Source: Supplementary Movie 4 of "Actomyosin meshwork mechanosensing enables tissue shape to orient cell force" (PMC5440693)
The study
The authors change the shape of the contracting ventral tissue in living Drosophila embryos at gastrulation, when the ventral furrow normally forms, and study tension and the actomyosin cytoskeleton in its cells.

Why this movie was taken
To probe tissue tension without a laser. All embryos were injected with double-stranded RNA against armadillo (fly beta-catenin) to lower adherens junction components and weaken cell-cell attachment. Three panels, top to bottom: Ctr-RNAi (control, Rh3 knockdown); Spn27A-RNAi (more cells around the circumference take the ventral fate); Fat2-RNAi (knockdown in the mother's follicle cells, giving rounder, shorter embryos). Magenta: Gap43::mCherry, cell membranes. Green: sqh::GFP, myosin II. Maximum-intensity projections of the apical signal; ventral view, anterior left, posterior right. Yellow lines on the final images are the authors' annotations, for 10 min after movie start. No clock or scale bar is printed; frame interval not given.

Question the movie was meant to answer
With junctions weakened, does the ventral tissue stay intact as myosin contracts, and if it opens, where and in what orientation in each type of embryo?

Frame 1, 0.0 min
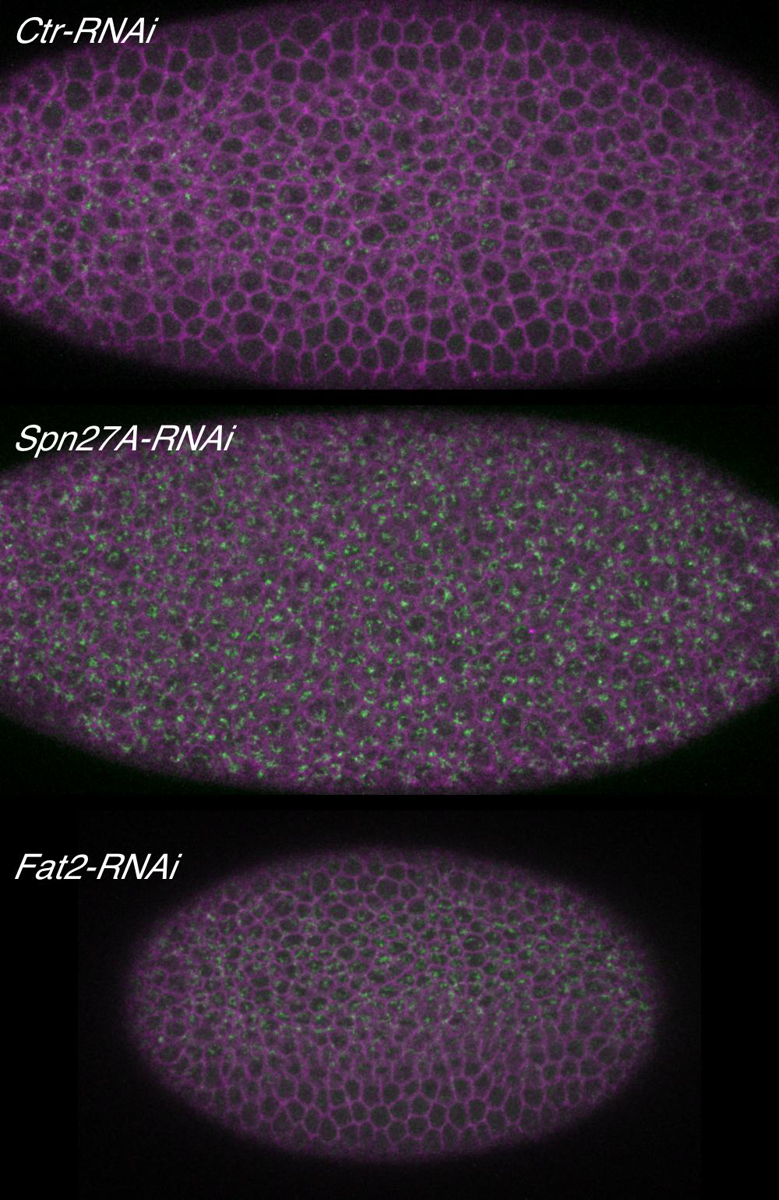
These are Drosophila embryos at the onset of gastrulation, each a single epithelial sheet around the yolk. Normally, high Toll–Dorsal signalling switches on Twist and Snail ventrally, and these cells activate Rho1 and ROCK at their apices. Myosin II then contracts an actin meshwork across each apex, and adherens junctions, where β-catenin helps link E-cadherin to actin, join the meshworks so that pull passes from cell to cell. In a normal long, narrow mesoderm, tension is greater along the anterior–posterior axis [PMC9187723] and cells constrict mainly across it, folding a furrow. With β-catenin reduced, the sheet should fail where load exceeds adhesion, so the place and direction of any opening report tension.

Contraction is just starting in the control and Fat2-RNAi embryos. Control ventral cells carry small, scattered myosin clusters within their apices, while flanking cells have clear outlines and almost no myosin. Spn27A-RNAi cells carry clusters across the whole visible surface, as expected when loss of this serpin lets Toll signalling spread. Their myosin is already denser and brighter, so this recording may also begin further into contraction. The Fat2-RNAi embryo keeps a myosin-positive band beside myosin-poor cells, but on a shorter, rounder body. Membranes still meet without obvious gaps in all three, so the weakened junctions are holding under this early load.

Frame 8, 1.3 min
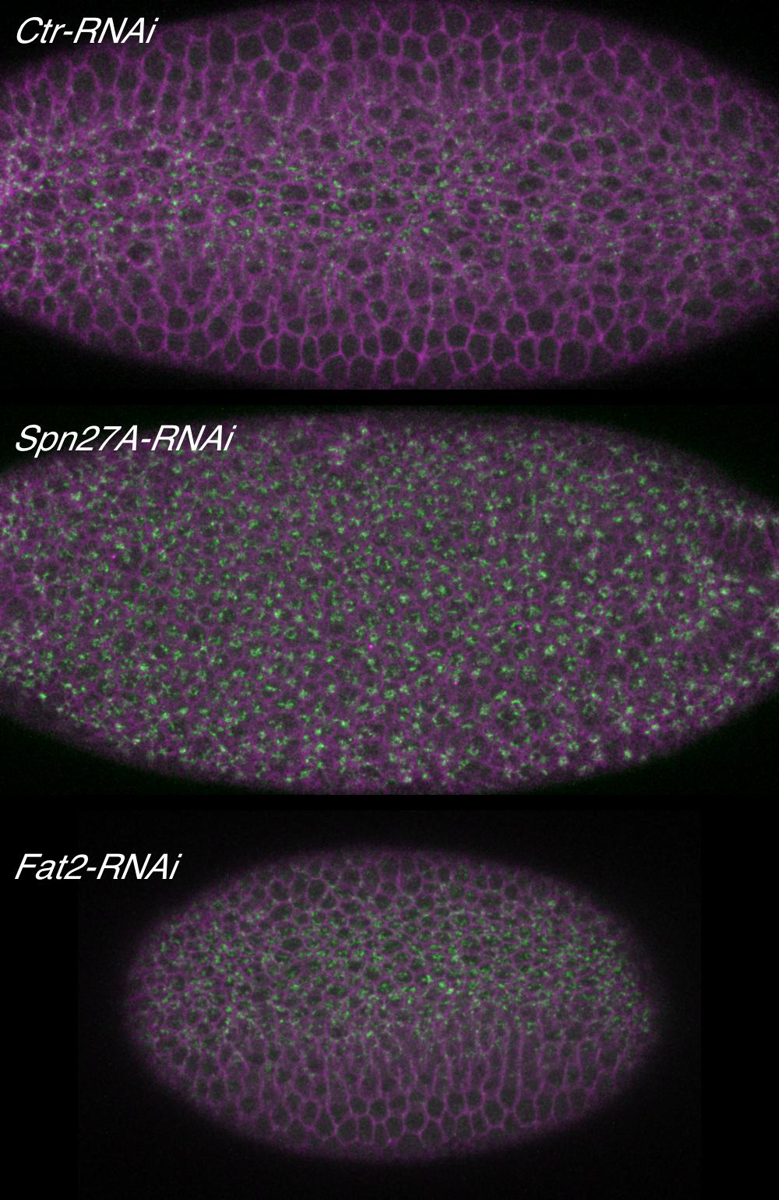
Myosin is now pulling strongly enough to reshape the tissue, and the weakened junctions still pass that pull on to neighbouring cells. In the control, myosin clusters grow brighter and denser at a steady pace. The ventral band narrows toward the midline, where some apices lengthen along the anterior–posterior axis. The myosin-poor cells beside it are drawn out toward the midline, probably stretched passively, which requires adhesion to hold. In the Fat2-RNAi embryo, myosin also builds up and the flanking cells elongate toward the band in the same way.

Spn27A-RNAi apices gather myosin into compact clusters and partial rings, yet most of this surface does not converge on a midline. Probably each contracting cell faces equally contractile neighbours, with few compliant flanking cells to draw in. The exception is near the posterior end, where a few myosin-poor cells look stretched. No clear tear has opened in any embryo, so load has not yet exceeded adhesion.

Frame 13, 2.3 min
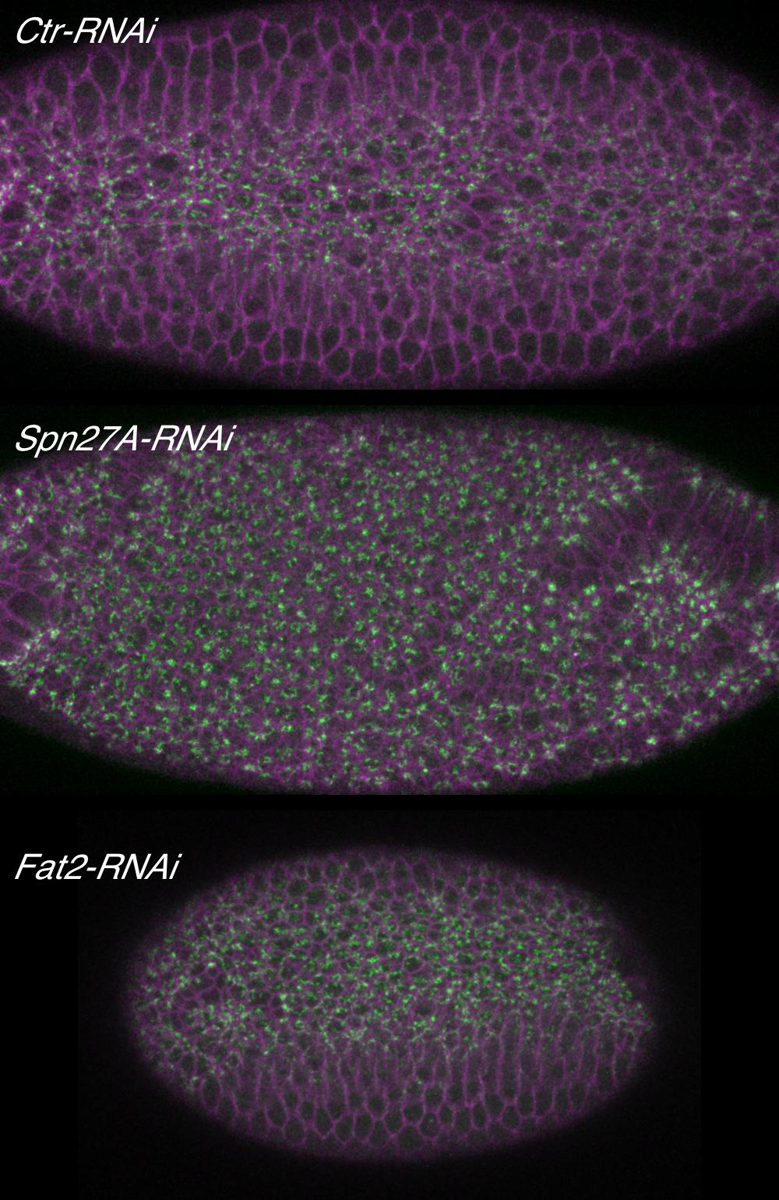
The Spn27A-RNAi sheet is no longer balanced: contraction has become patchy, and the first large separation in its myosin network opens near the posterior end. Between about 1.5 and 1.9 min, contractile cells there gather into a tight, myosin-bright cluster, while the myosin-poor zone beside them widens quickly, then more slowly. Cells in this zone are drawn out between the cluster and the contractile tissue opposite. Weaker myosin-poor patches border the cluster anteriorly, and another appears at the anterior end, so separation follows no single axis yet. Probably a weak coupling failed, letting the stronger side draw away; local loss of contractility could look similar. Membrane outlines still span the zone, so cells need not have fully detached.

The control band narrows further and flanking cells lengthen toward it. Just posterior of its middle, from about 2.1–2.3 min, a few myosin-poor cells stretch along the anterior–posterior axis between brighter myosin on either side, a first weak spot. Fat2-RNAi flanking cells also lengthen, and a small myosin-poor patch appears anteriorly. Both patches are far smaller than the Spn27A-RNAi opening, so these weakened junctions still largely carry the load.

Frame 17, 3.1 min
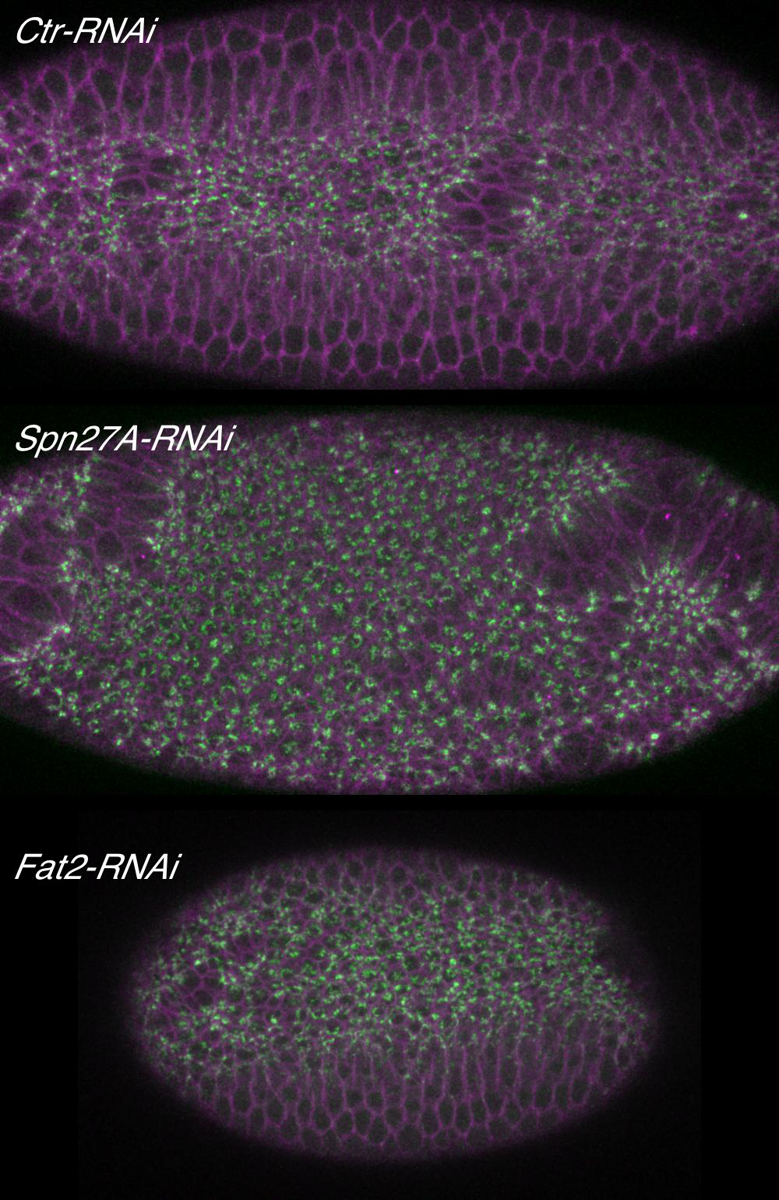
The control mesoderm now starts to fail, and it gives way along the embryo's long axis. The few stretched cells posterior of its middle become a clear myosin-poor opening, which widens most abruptly between about 2.7 and 2.9 min. Myosin-bright cells border it anteriorly and posteriorly, and the cells inside are stretched between them along the anterior–posterior axis. A smaller patch opens near the anterior end. The contractile tissue is thus parting into successive segments, as expected if tension is greatest along that axis. Membranes still cross both patches, so the contractile apical network has probably uncoupled while the cells keep some attachment.

In Spn27A-RNAi, a second large separation opens anteriorly, mostly between 2.5 and 2.9 min, then slows. Recoil after a break, or continued contraction that meets new resistance, could both give this course. Here too cells are drawn out along the long axis, whereas the older posterior zone, still enlarging, pulls apart obliquely; direction still varies by site.

The Fat2-RNAi band concentrates its myosin and draws on its flanks without a comparable opening in its central part. At its posterior end the surface sinks out of the apical view, probably an early fold made by contractile tissue that still pulls together.

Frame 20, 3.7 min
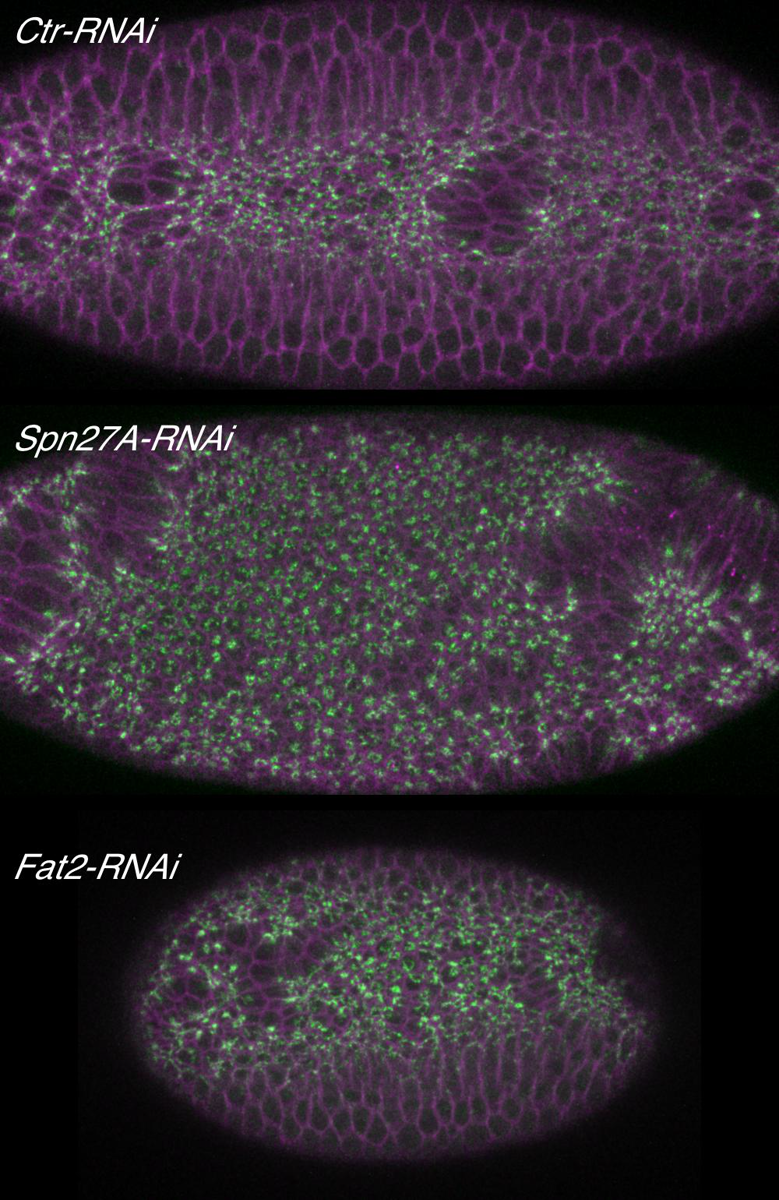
The Fat2-RNAi mesoderm now fails too, so a shorter, rounder body does not spare it from tearing once junctions are weak. Between about 3.1 and 3.5 min a broad, irregular opening forms just behind the small anterior myosin-poor patch, and a strand of myosin-bright cells still separates the two; growth then slows. Myosin-bright cells gather into clumps around the openings, while the cells inside have enlarged, fairly rounded apices rather than one clear direction of stretch. Pull there is probably less one-sided than in the control, though a single irregular opening is weak evidence. The posterior end of this band keeps sinking out of the apical view, so some folding continues while the front of the band tears.

In the control, the posterior opening lengthens by roughly a quarter along the anterior–posterior axis, and a third myosin-poor patch clears near the posterior end. Thin myosin strands still run along the sides of the openings, probably bearing load between segments. Spn27A-RNAi's large openings change little, but small myosin-poor patches spread in its posterior half, one at the lateral edge. Membranes still cross the openings in all three embryos.

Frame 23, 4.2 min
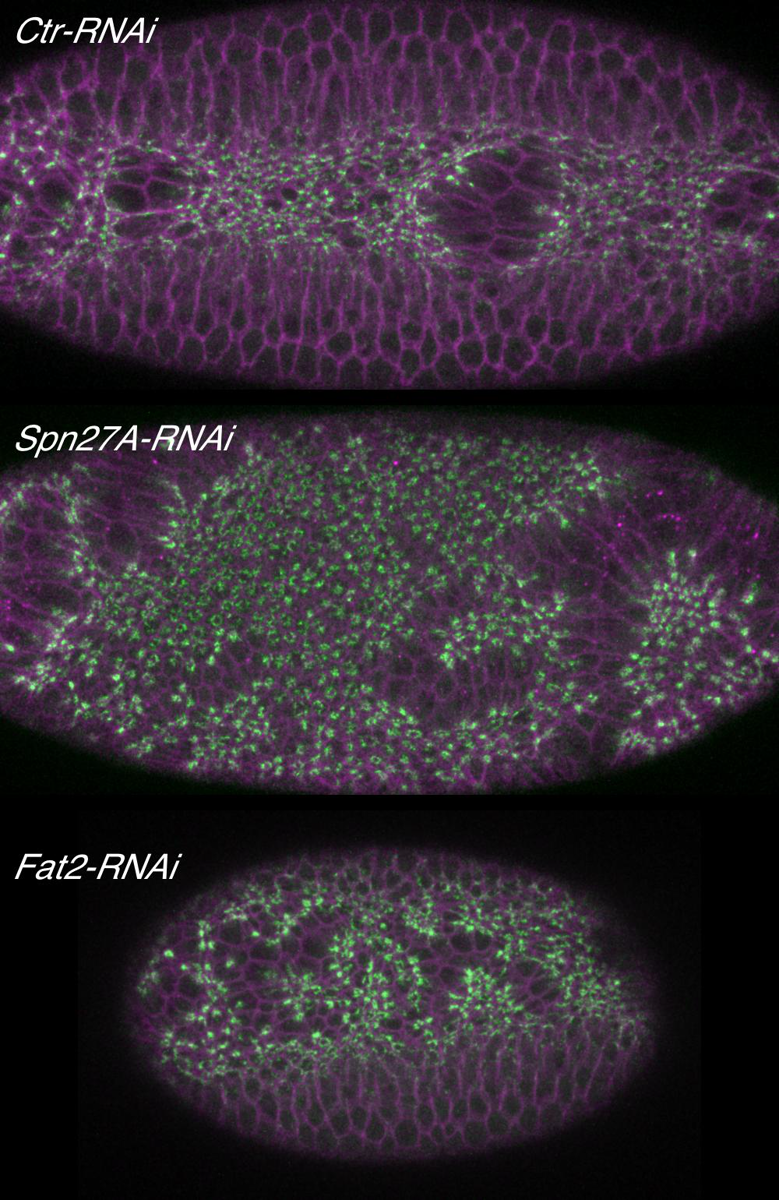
The contractile sheets of the Fat2-RNAi and Spn27A-RNAi embryos now fragment at several sites, while the control mostly extends its existing failures. From about 3.8 to 4.2 min, new myosin-poor patches spread through the central and posterior Fat2-RNAi band, leaving its contractile cells in clumps and irregular bridges. Cells between them have broad, rounded apices with no shared direction of stretch. These additional openings strengthen the earlier inference that pull is less one-sided here. Each clump probably contracts toward its own centre once coupling to its neighbours weakens.

In Spn27A-RNAi, a small posterior-half patch becomes a broad opening, mostly from 3.8 to 4.0 min. Many cells inside are drawn out across the long axis, toward myosin-rich cells on either side, unlike those in the anterior opening. Tension in this widened mesoderm therefore seems not to share one axis.

The control's posterior opening lengthens modestly along the anterior–posterior axis, with enlarged cells inside. Membranes still span the openings, so uncoupled apical myosin networks remain likelier than holes.

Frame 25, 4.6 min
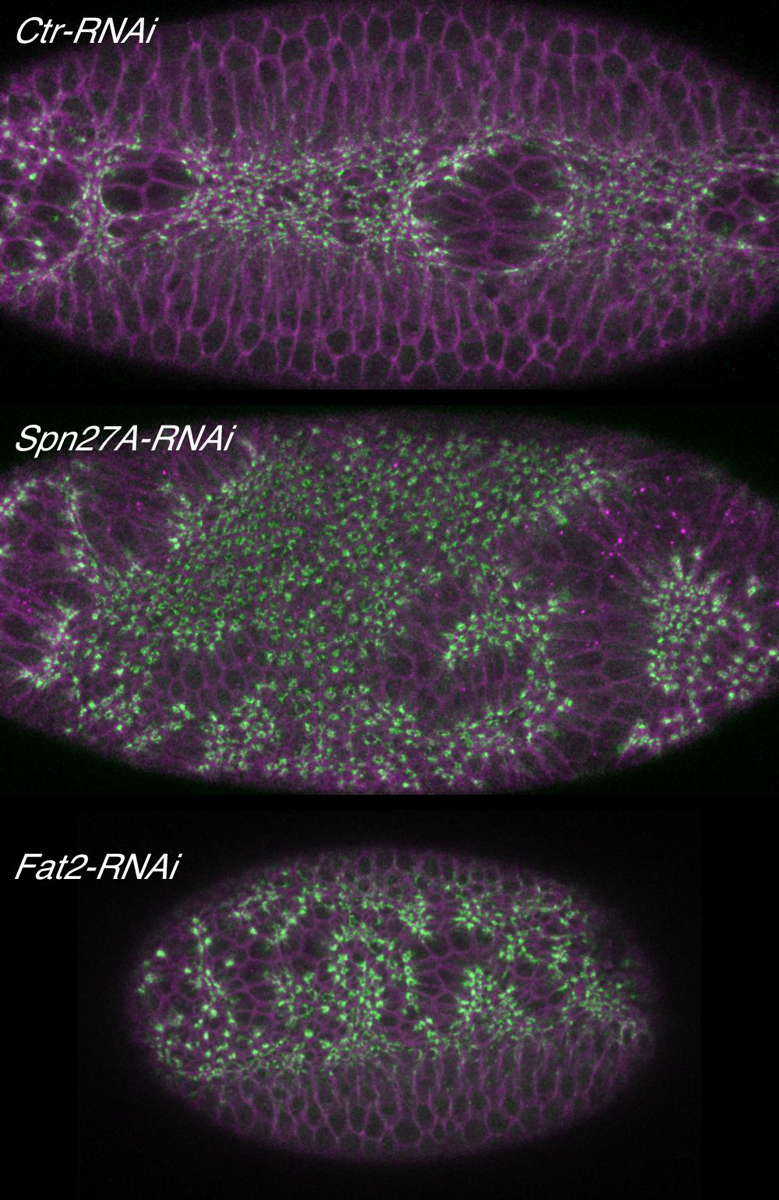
The torn contractile networks keep pulling inward, so fragments become more sharply separated while the cells between them give way. In Fat2-RNAi, myosin-bright clumps stand out more clearly from 4.2 to 4.6 min, mainly because cells at their edges are pulled off or stretched; the cells within the clumps stay about equally close. Cells bordering the clumps are drawn out toward the nearest one, in many directions, whereas cells farther away keep broad, rounded apices. Each clump thus seems to act as its own contractile centre, supporting pull without one dominant axis. At the posterior end, the surface that had sunk begins to return to view, probably because a broken network cannot hold the fold.

In Spn27A-RNAi, the compact posterior cluster separates from a smaller group at the lateral edge, and the zone in front of the cluster widens, with its cells stretched along the long axis. Cells in the neighbouring opening still stretch across it, so direction remains local.

The control's openings enlarge only modestly, but their margins become smoother and rounder, bordered by thin myosin-rich arcs. Probably these rims carry tension around the uncoupled cells, linking the contractile segments. Membranes still span the openings.

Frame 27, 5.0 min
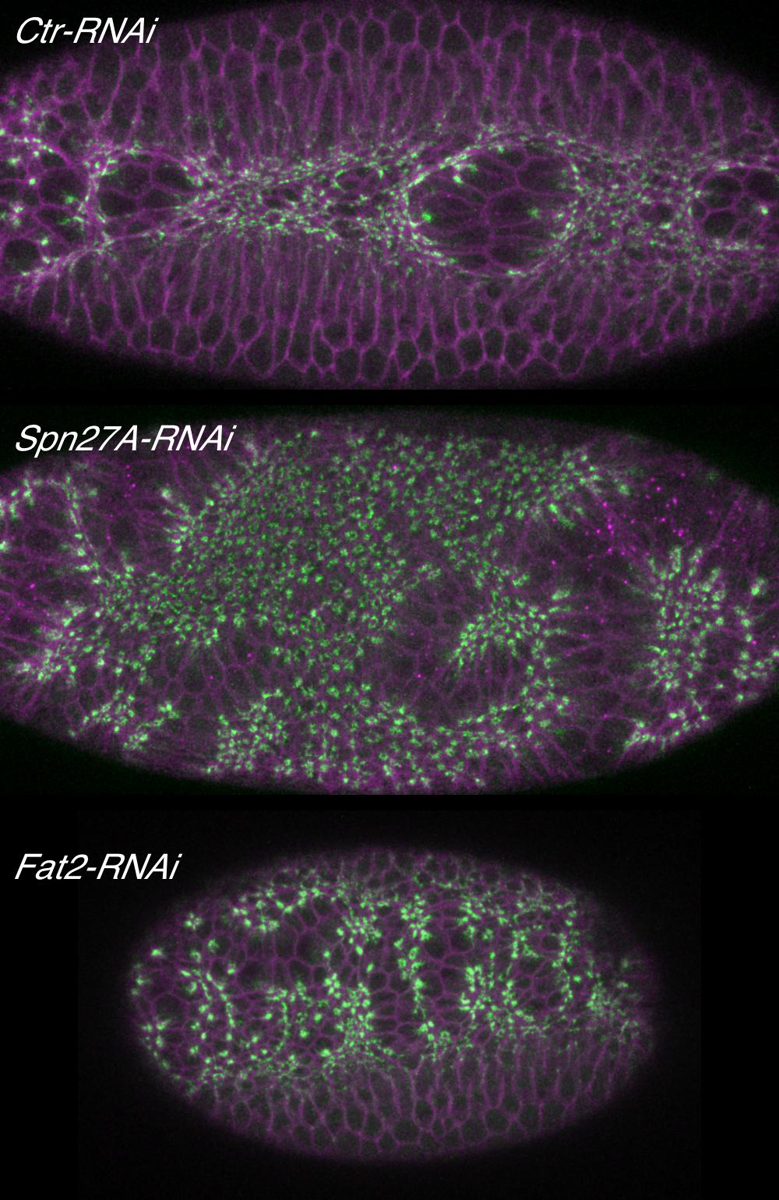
Coupling keeps failing inside the surviving contractile tissue, and the Fat2-RNAi embryo shows this most clearly. From 4.6 to 5.0 min its large central clump splits into two smaller clusters, one toward each side of the band, and both separate from a chain of myosin-bright cells just posterior. The new gaps therefore run both along and across the long axis, again arguing against one dominant direction of pull. Cells in the gaps expose broader apices, and membranes still connect them.

In the control, the segment between the anterior and central openings narrows further toward the midline, while small gaps within it lengthen along the anterior–posterior axis. Myosin aligns into strands along these gaps, probably because remaining connections carry mainly lengthwise tension. Flanking cells keep stretching inward, so some furrow-directed convergence persists.

In Spn27A-RNAi, anterior lateral groups draw apart and the myosin-poor zone beside them spreads, while most of the central sheet stays continuous.

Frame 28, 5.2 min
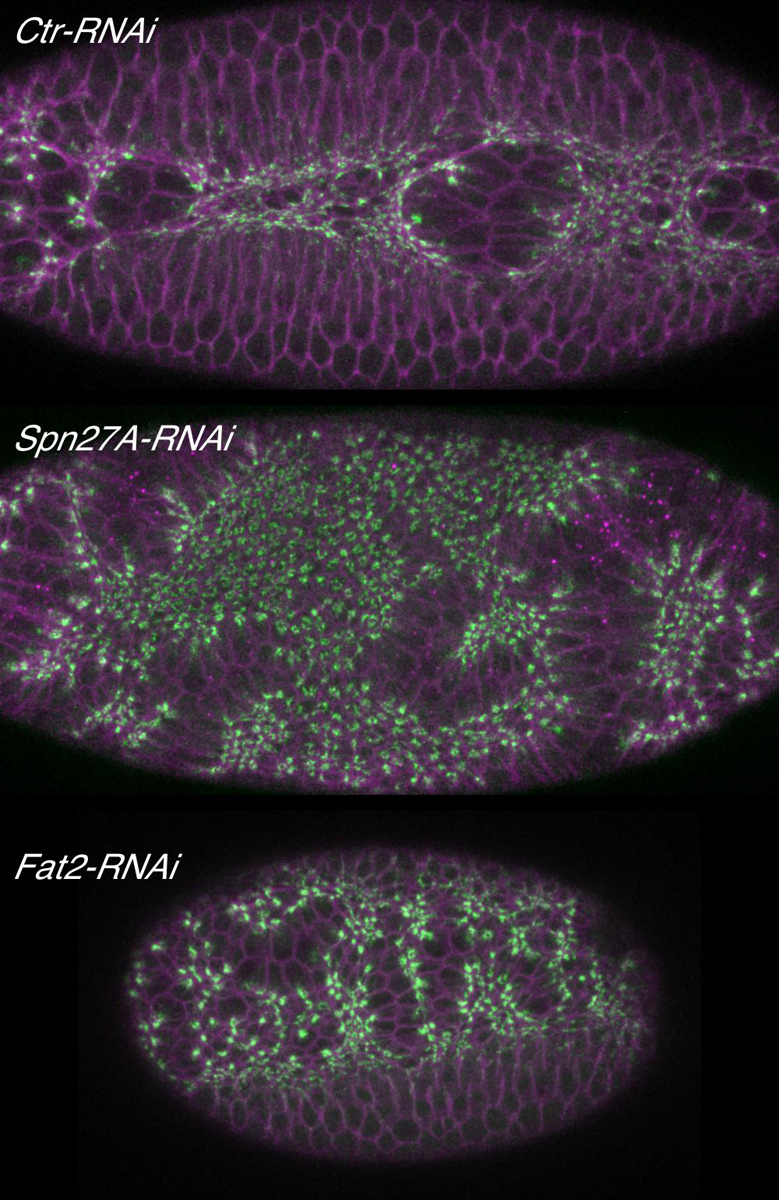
The remaining control segment between the anterior and central openings is now being hollowed out from inside, and its load is shifting to its two sides. Over this short interval, the small gaps along its midline enlarge and clear of myosin, staying longest along the anterior–posterior axis, while myosin gathers into two lengthwise strands that run toward the rims of the neighbouring openings. Cells between the strands have probably lost apical coupling to contracting neighbours, leaving the strands to carry more of the lengthwise tension. The central opening also lengthens slightly. Flanking cells remain stretched up to the strands, so attachment across the band's edges persists.

Fat2-RNAi changes less: its clumps and the thin, crosswise chain of contractile cells persist, with slight widening of the posterior gap. Spn27A-RNAi keeps its pattern, with its central sheet still continuous. In both, the remaining connections are holding for now, though so short an interval does not show that contraction has eased.

